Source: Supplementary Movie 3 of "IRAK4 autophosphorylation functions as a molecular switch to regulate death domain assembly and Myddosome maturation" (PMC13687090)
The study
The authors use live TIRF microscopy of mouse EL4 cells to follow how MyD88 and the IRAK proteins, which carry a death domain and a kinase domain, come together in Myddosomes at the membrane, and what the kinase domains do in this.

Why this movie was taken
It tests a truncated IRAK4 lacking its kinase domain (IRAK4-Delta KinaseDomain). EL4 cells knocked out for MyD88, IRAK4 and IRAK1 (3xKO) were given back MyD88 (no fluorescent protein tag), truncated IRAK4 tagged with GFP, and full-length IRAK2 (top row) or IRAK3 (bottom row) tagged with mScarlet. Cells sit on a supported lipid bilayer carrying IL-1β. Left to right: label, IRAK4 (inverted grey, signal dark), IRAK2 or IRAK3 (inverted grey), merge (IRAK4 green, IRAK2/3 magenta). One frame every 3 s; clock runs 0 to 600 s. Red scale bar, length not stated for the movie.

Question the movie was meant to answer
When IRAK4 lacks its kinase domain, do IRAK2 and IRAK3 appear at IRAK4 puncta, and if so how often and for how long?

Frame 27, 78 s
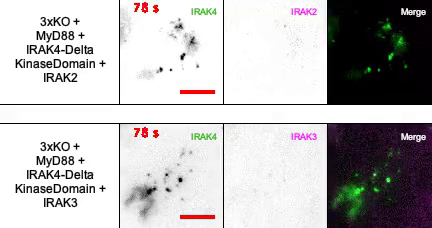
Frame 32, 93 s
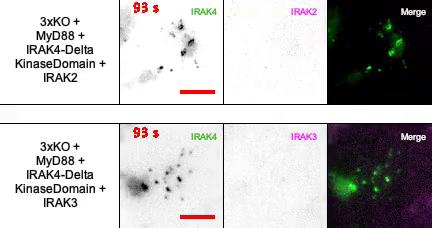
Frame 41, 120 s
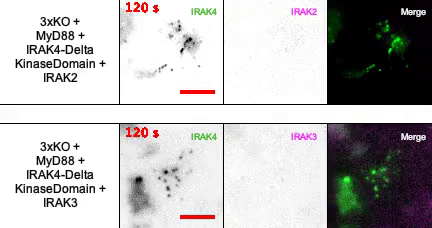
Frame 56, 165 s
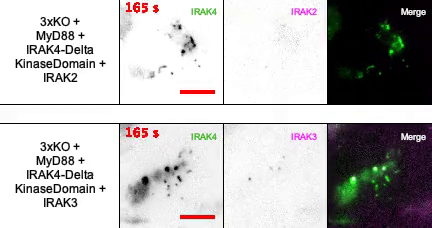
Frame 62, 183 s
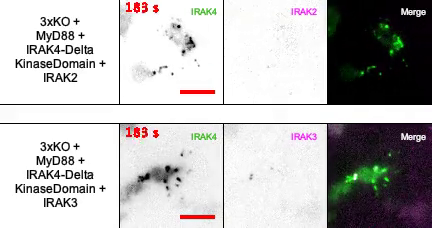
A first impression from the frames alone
Puncta outside the footprint still gain IRAK3 and IRAK4, so they are probably not detached remnants. Seen: around 135-153 s a clear gap separates the hazy footprint from the central IRAK4 puncta, yet two of these become denser in IRAK4 and gain IRAK3 before haze bridges the gap at 165 s. An isolated punctum later gains IRAK3 almost at once at 351 s. Established: IRAK proteins are cytosolic and must reach the membrane from inside a cell. Inference: these sites keep access to cytosol through thin tethers or membrane lying above the TIRF field. This argues against the detached-remnant alternative in the summary, at least for these puncta.

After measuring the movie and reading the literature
Signalling spots load IRAK3 beyond the visible cell
In one cell, three of nine signalling spots that look detached clearly picked up IRAK3, most likely because the cell lies just above them where this microscope cannot see it, although no membrane marker was there to prove it.

Two limits come first. Membrane continuity, on which the interpretation depends, cannot be tested: the movie has no membrane marker. And clear gain in the second colour beat its control in only 1 of 7 rows of the other movies measured.

A Myddosome sits on the inner face of the plasma membrane, held under IL-1-bound receptors, and its IRAK proteins arrive from the cytosol. The first reader saw IRAK4 puncta away from the grey footprint gain IRAK3 and argued they are not abandoned membrane.

The IRAK3 part is real for some puncta. Of nine outside the footprint in this one cell, three (A, B, C) are clearly positive, three weak and transient, three negative. A climbs from nothing at 123 s to 468 at 147 s while the gap stays near background. C had IRAK3 from the start of the window. At 351 s C jumps from 64 to 417 in one frame at steady IRAK4, having carried weak IRAK3 before.

The IRAK4 part is undecided. A and B sharpen as neighbouring puncta merge into them. Summed IRAK4 is flat or falls, yet a tighter aperture rises 30-62%, and A is clipped. A's two colours rise together (r = 0.82), so a change in height may contribute, but it cannot produce a more than tenfold IRAK3 rise.

Why do puncta outside the footprint load IRAK3? The footprint is only where cytosolic GFP lies in the thin evanescent layer. A patch of haze lay over A at 99-117 s, incompletely separated from the main footprint, then faded. Haze returned on the far side of the puncta before the gap closed. This is one episode. IRAK4 puncta are born in low haze in four of four other movies, though in some rows most are born in haze. In Movie 5's kinase-dead row many assemble with almost no IRAK4 haze.

I infer, at 0.8, that A, B and C reach living cytosol. Overlying membrane just outside the TIRF field is simpler than tethers, which were not seen. Why other puncta stay negative is unknown.

The paper reports transient IRAK3 recruitment with truncated IRAK4; Supplementary Fig. 2 was viewed, main Fig. 2 could not be opened. Merging, membrane-tethered Myddosomes are known (PMC10561168), as are isolated lymphocyte contacts in TIRF. The finding is ordinary: a caution against reading haze as a cell outline.

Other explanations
1) Detached fragments or vesicles, 0.07: a sealed pool fits poorly with A's IRAK3 rising from near zero by over tenfold and with haze returning over the same place; IRAK3 already trapped inside and redistributing is not excluded. 2) Refocus or membrane settling deeper in the evanescent field, 0.08: for it, IRAK4 and IRAK3 rise together at A (r = 0.82) and B (r = 0.56), and local IRAK4 rises 30-62%. Against it, the same change cannot lift IRAK3 over tenfold at A; r is -0.17 at D and -0.29 at E; IRAK4 is steady at 351 s. It may contribute. 3) Merging delivers IRAK3, 0.04: explains some IRAK4 sharpening, but A's satellite carried no measurable IRAK3 and A's IRAK3 kept rising 9 s after the merge. 4) Thin tethers, 0.15 (inside the 0.8): compatible, none seen. 5) Noise, bleed-through or compression, 0.01 for A, B and C; for D, E and F it is not excluded, since the noise maximum was 101.

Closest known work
Nearest: PMC10561168 (opened by keyword): Myddosomes in EL4 cells on IL-1 bilayers are tethered to the plasma membrane, mobile, and merge and split. Same: merging of A and B. Differs: no IRAK3 and no haze gap in the passages read. PMC8105725 (opened by keyword): MyD88 puncta form at the cell-bilayer interface, fuse, split and recruit IRAK4/1; differs: no IRAK3. PMC4361759 (opened by keyword): lymphocytes touch surfaces by microvilli tips seen as isolated TIRF spots, penetration depth 100-200 nm; differs: membrane label, no Myddosome. PMC13687090 (source, opened): transient IRAK3 recruitment. Left as new: only that 3 of 9 puncta outside visible haze in one cell clearly carry or gain IRAK3, a detail rather than a new behaviour.

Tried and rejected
Tests the claim needs: (a) IRAK3 above noise, run, passed for 3 of 9 puncta; (b) IRAK4 gain beyond merging, run, undecided (sums flat or falling, local aperture up 30-62%, clipping); (c) refocus, run, argued against but A's r = 0.82 leaves a contribution; (d) repetition of gain, run, clear in 1 of 7 other rows; (e) membrane continuity, cannot be run. Residual grey in the gap as proof of membrane was rejected: 25-29 is close to the nearby 17-21. My earlier statement that D, F and H stay near noise was wrong for D and F, which are weakly positive. A first version of the tracking script crashed. Searches for shed receptor clusters found nothing closer.

